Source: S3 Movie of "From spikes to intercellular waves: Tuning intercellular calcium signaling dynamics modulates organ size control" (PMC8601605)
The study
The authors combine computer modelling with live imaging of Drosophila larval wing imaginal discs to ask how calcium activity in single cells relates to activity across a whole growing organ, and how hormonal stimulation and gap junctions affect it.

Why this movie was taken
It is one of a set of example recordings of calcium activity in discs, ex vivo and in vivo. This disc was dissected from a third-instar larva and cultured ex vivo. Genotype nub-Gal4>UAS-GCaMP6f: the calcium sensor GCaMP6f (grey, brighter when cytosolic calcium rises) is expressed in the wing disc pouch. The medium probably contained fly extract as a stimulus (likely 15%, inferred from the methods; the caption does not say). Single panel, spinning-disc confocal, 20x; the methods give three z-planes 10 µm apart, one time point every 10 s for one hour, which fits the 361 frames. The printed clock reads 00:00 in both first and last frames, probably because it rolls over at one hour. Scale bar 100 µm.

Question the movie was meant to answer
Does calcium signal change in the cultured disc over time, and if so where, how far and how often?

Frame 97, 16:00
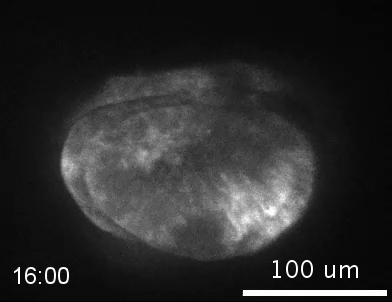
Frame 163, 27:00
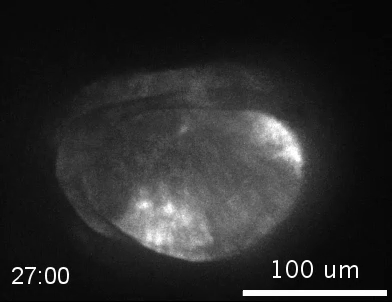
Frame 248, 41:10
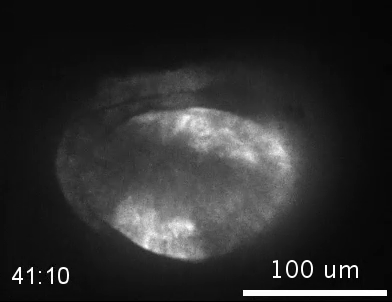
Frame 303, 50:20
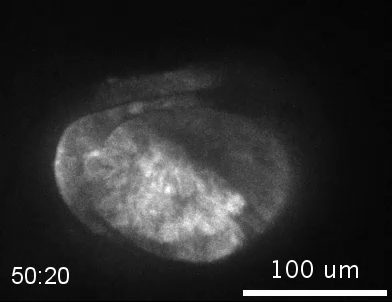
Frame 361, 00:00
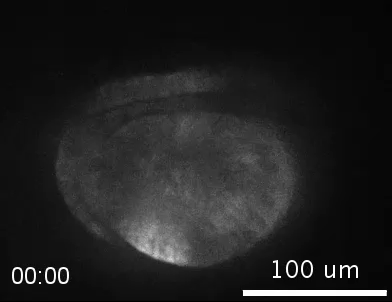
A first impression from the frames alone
A narrow second line splits the late region, and activity can stop along it. Seen: a thin dark line or step meets the rim within the late region at 39:20, 44:30, 46:10 and 58:10. At 51:20 activity ends sharply along it. At 53:00 two rim spots flare with a dark gap between them. At 36:00 a quiet corridor points toward the same place, and at 54:50 a longer oblique corridor lies between the fold-side and opposite fronts. The notes describe the corridor but not a recurring line. Inference: cells along the line may be less coupled or less excitable, for example at the dorsal-ventral boundary, which would run roughly along the long axis. A shallow crease forming as the disc narrows is the main alternative, but a crease alone would not obviously make one side fire without the other.

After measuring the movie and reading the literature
Dark line in wing disc is mostly fixed
A thin dark line near the edge of this cultured fly wing disc is really there late in the movie, but it is equally visible when the tissue is quiet, and three of the four late calcium waves cross it without unusual delay, so it looks like a fixed streak in the tissue rather than a barrier between cells; one weak wave did die out just past it.

Tests that could not be run come first: the file has no separate z-planes and no membrane, Wingless or Cut marker, so neither a crease nor a compartment boundary can be shown directly.

The pouch fires in about eight rounds of calcium waves, and the lower-right part is often reached last. The first reader saw a thin line splitting that part late in the movie and suggested that cells along it are poorly coupled.

The line is real. From about frame 215 a dark slit with a brighter strip on its upper-right side runs obliquely in from the rim, the deepest of eight streaks in that arc. It behaves like structure: at the two outer depths the same side is brighter in 155 of 161 quiet and 117 of 119 active late frames, with similar median ratios. It emerges during a texture change, after the right edge had drawn in by about 30 pixels. A crease or a seam between tilted cell rows would fit, but this is inferred; a sharpness test did not show a focus jump.

Strong waves are not held up at it. In three strong late waves, 0 of 9 crossings were slower than the 90th percentile of crossings elsewhere on the same path. Over all four late waves it is 1 of 12, and 5 of 12 exceed the median.

The exception is a weak wave at frames 295-323, the source of the apparent stop at 51:20. At the innermost of three depths it is delayed 3.5 frames at the line, the largest value on that path. Yet the strip across the line fires one to four frames after the snapshot, and in 3 of 3 depths the main fall in amplitude comes beyond the strip, some 7 pixels further on. In 3 of 9 strong-wave tests amplitude also clearly falls beyond the strip, so a gradient of excitability there is possible. Strong-wave amplitudes are clipped by the display (15-62% of local pixels), which limits this comparison.

The two rim spots at 53:00 are the bright flanks of the static slit. The corridors at 36:00 and 54:50 are a broad zone where fronts from two sides close last. The dorsal-ventral boundary is unlikely: the line is tilted about 40 degrees from the fitted long axis.

Figs 1-5 and S8 of the source paper show no such line. The nearest known result is confinement of waves by hinge boundaries. Arrest was not tested in other movies. I judge the line a fixed feature read as a signalling border; only one weak wave in one disc argues otherwise.

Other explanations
1. Conditional barrier that affects only weak waves, at the slit or at the far edge of the strip: for, the 295-323 wave (3.48-frame delay at one of 3 depths; amplitude drop beyond the strip in 3 of 3 depths; clear drops beyond the strip in 3 of 9 strong-wave tests); against, the drop is past the line rather than at it, the innermost amplitude falls before the slit, and there is only one weak wave. About 12%.
2. Dorsal-ventral boundary: for, near one end of the pouch; against, tilted about 52 deg against about 10 deg for the fitted long axis (the mask includes the rim/hinge band, so approximate), meets the rim ventral to the axis, not distinct before about frame 210. No marker. About 3%.
3. Lasting difference in GCaMP level or resting calcium across the line, without a crease: fits the stable ratio; the texture change at its appearance argues for shape. Not separable from a crease here. About 8%.
4. Collision of fronts only: explains the two corridors, not a line seen at rest. About 1% for the line itself.
5. Noise, compression, repeated frames: about 1%; persists about 140 frames, no repeated frames.

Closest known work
PMC5317010 (opened, passages) is nearest: pouch waves are confined at dorsal and ventral hinge boundaries, even before folds are deep. Same: tissue lines related to wave limits. Differs: those are at the pouch border and stop waves; this line is inside the pouch and is crossed. It also reports fronts that do not notably lose amplitude, unlike the weak wave here.
PMC4980486 (opened, passages): a wave stops at an inx2 mutant clone; here there is no clone and no lasting stop.
PMC8601605 (source, opened): no such line found.
PMC4995041 (abstract only): tension at the dorsal-ventral boundary, no calcium data in the abstract.
Left as new: only that one weak wave in one disc faded just past a fixed line; not enough for a finding.

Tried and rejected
Focus shift at frame 210: sharpness showed no jump in the line region, so I withdraw focus as a supported cause. My first wording that every delay was at or below the local norm was too strong: 5 of 12 exceed the local median. Near-saturation is now measured, not assumed. Rim kymograph in a check was corrupted by printed text and repeated in a check. Onset times of the 281-321 window in a check were invalid (tail of the earlier wave). A check failed and was replaced by a check. S4 and S18 rim contours in a check were distorted by the fold. Recovery intervals before the fading wave were similar near and beyond the line (about 24-28 frames), so refractoriness is left open. The line could not be traced securely before about frame 210; in fixed image coordinates the quiet ratio at frames 151-204 is 1.05-1.09, uncorrected for drift.

